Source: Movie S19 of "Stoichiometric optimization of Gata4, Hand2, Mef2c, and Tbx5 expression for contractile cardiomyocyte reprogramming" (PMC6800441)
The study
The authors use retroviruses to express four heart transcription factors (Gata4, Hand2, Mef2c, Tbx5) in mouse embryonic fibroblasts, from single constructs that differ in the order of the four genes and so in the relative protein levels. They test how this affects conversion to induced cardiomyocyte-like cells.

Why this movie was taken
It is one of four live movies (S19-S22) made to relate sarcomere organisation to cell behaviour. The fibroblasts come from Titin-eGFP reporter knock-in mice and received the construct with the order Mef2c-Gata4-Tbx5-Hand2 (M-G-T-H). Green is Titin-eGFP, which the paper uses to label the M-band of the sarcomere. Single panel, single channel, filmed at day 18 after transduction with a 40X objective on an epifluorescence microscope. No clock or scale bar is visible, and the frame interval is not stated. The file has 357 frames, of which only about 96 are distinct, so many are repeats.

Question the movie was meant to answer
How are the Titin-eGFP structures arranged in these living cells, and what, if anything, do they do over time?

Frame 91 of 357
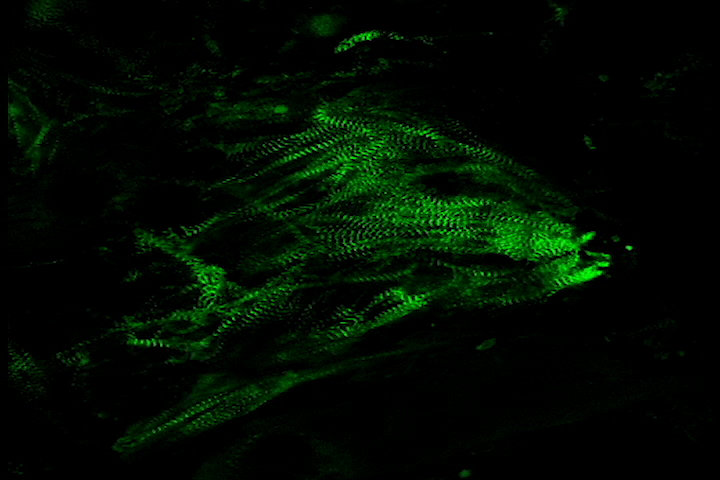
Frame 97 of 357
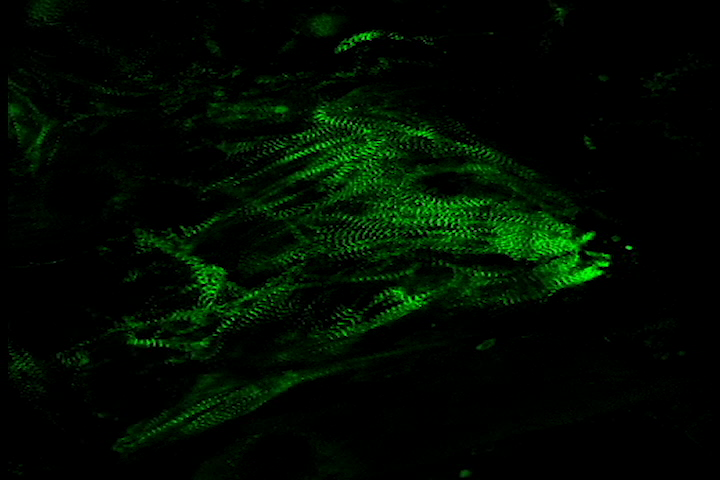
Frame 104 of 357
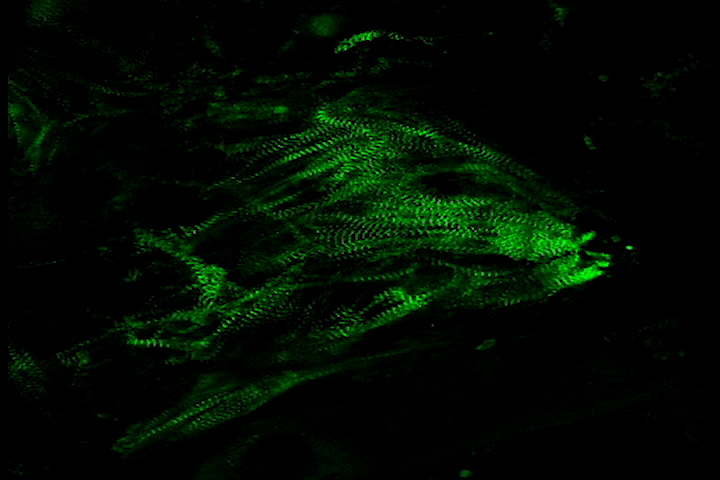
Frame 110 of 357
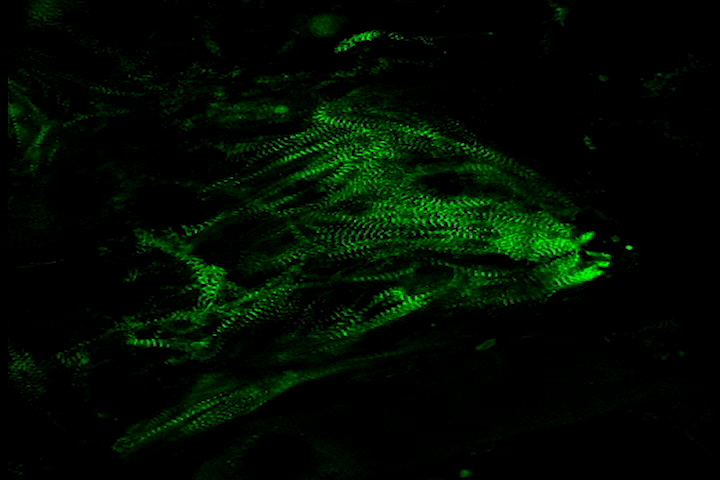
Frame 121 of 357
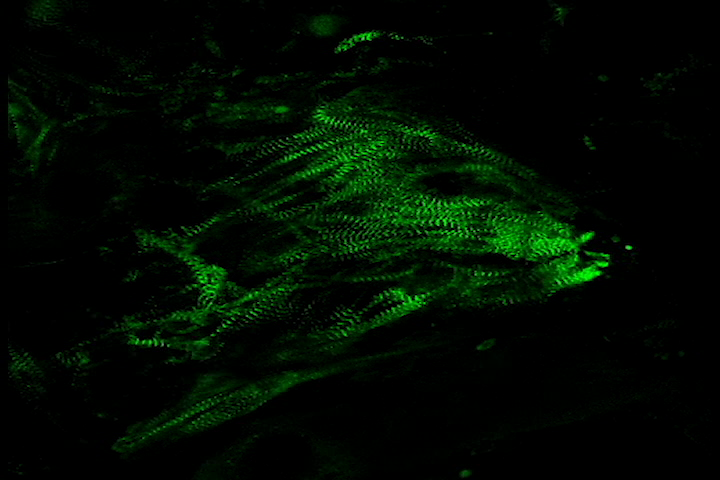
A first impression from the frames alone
Possible repeated order of activation: slanted strand, then central bundle, then upper bend. The slanted strand draws together at 86, 116 and 140. The central bundle shortens in the next view each time (91, 121, 146), and the upper bend is then displaced (97, 127, and after a near-quiet view 157). An order repeated about three times would not fit independent random firing. It could be a slow wave along a fixed path, or one bundle stretching and triggering the next. The sample is small. The wide contraction at 164 follows bend movement instead, and the bend does not always move in the same direction.

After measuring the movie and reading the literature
Muscle strands twitch separately; fixed order unproven
In one patch of reprogrammed cells, bundles of muscle fibres twitch at different moments rather than together, but with only 30 distinct pictures the apparent repeating order (4 of 10 strand twitches at a middle threshold) is not reliably more than chance.

What would decide the question could not be done: no faster recording, no calcium signal in these cells, no stretching of a strand. What could be tested came out mixed to negative.

Seen: in this one field of reprogrammed fibroblasts, bundles of sarcomeres shorten at different moments. One strand moves while rows beside it stay still. Activity is also confined to small regions in 3 of 3 other Titin-eGFP movies. Whether the bundles here belong to one cell is unknown.

The first reader saw a fixed order: slanted strand, central bundle, upper bend. The file holds 30 separate exposures, and its second half is an exact replay. Most twitches fill one or two exposures, so onset order within an interval is invisible, and the interval is not stated.

The named events exist: strand at exposures 14, 19, 23, central bundle at 15, 20, 24, bend at 16, 21, 26. The order is not clean. Part of the central bundle already moves at 14. The bend also moves at 20 with the central bundle and at 23 with the strand. Different central rows shorten each time, and the third repeat takes an extra exposure.

Counting every strand-active exposure, the full order follows in 7 of 12, 4 of 10, 2 of 10 or 1 of 8 as the threshold rises, with p from 0.007 to 0.31. Regions and thresholds were set after seeing the sequence, and at low thresholds another order of the same bundles does as well. Exposures before the claimed window give an excess at the lowest threshold (p=0.03) and none above it. A test for any reproducible order finds none in S19 to S22, though it finds a planted repeating sequence. A planted chain would be caught 86% of the time with 30% missed events, 56% with half missed. A strict order is unlikely; a loose one remains possible, about 10%.

A travelling wave and stretch triggering are untested as causes. Kymographs show steps between adjacent rows in both directions, but neighbour and direction tests show nothing consistent. Local calcium release is a guess, drawn from work on adult diseased myocytes.

The source paper says only that contractions were visualised. The nearest paper opened reports stochastic sarcomere motion within stem-cell cardiomyocytes. Only a repeatable order between bundles would be new, and that is not shown. Low interest.

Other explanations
1) Slow wave along a fixed path, about 8%. For: excess of chains at low threshold; in the upper fan activity steps to neighbouring rows (0-1-2-3, 19-20-21 upward; 26-27-28-29 downward). Against: direction reverses; up/down asymmetry p=0.57; no neighbour excess at lag 1 (z -0.6 to 0.3 at 20-50 px); the central bundle lies below the strand and the bend above it. Scattered uncorrected hits in a check (S19 lag 3 at 50-70 px p=0.038; S20 up/down p=0.053; S21 lag 2 at 150-250 px p=0.006; S22 lag 3 at 35-50 px p=0.002) share no lag or distance, as expected among about 50 comparisons per movie. 2) Stretch of one bundle triggering the next, about 4%. Against: strand and central move together at 14, bend and central at 20. Not testable without force or calcium. 3) Separate rhythms of similar period, about 8%. For: strand period 4.69 exposures, p=0.04 uncorrected; bend to strand lag 2 r=0.62, family-wise p=0.015 by shuffling. Against: 0.13 when each rhythm is kept; central and bend periods p=0.81 and 0.60, no shared peak p=0.45. 4) Drift, focus or splice as the source of motion: rejected for single events, since neighbouring rows stay still in the same exposure. Aliasing of a faster rhythm cannot be excluded.

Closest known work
Nearest opened: PMC13574337: human stem-cell cardiomyocytes; sarcomeres along a myofibril move out of step, mostly stochastically beat to beat. Same: heterogeneous sarcomere motion seen with a sarcomere reporter. Different: lines within rhythmically beating cells, irregular cells excluded; passages read report no order between bundles; not reprogrammed cells. PMC6209824 (opened): review; asynchronous calcium release gives non-homogeneous myofilament activation, parallel myofibril layers with different activation timing; adult diseased myocytes. PMC5059139 (opened): asynchronous single-cell calcium oscillations in the mouse cardiac crescent; calcium, no sarcomere motion. PMC5852542 (opened): spontaneous calcium waves in rat myocytes; no bundle order. PMC6482135 (opened): same reporter line; no bundle dynamics in passages read. PMC7532212, PMC6597731 (abstracts only): spontaneous oscillatory contraction; not tested here. What would be left as new is only a repeatable order between bundles, which is not shown; asynchrony itself is a known kind of behaviour.

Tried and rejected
Tile-averaged block tracking as bundle traces: too coarse for narrow rows; the strand gave no event above 2.5 MAD, so activity against a local median and narrow-row tracking replaced it. Dense optical flow gave spurious large vectors at edges. Whole-field rhythm: no significant peak in 4 of 4 movies. Neighbour-to-neighbour spread: nothing consistent in 4 movies. Transverse wave suggested by the kymograph: not supported. GCaMP movie S2: six frames by eye, not able to settle order within a cell. Displacements at 14 in the narrow strand rows are uneven between neighbouring tiles (-4.0 to +4.2 px), so the strand's event is shown by activity and difference images, not by a clean shortening profile.

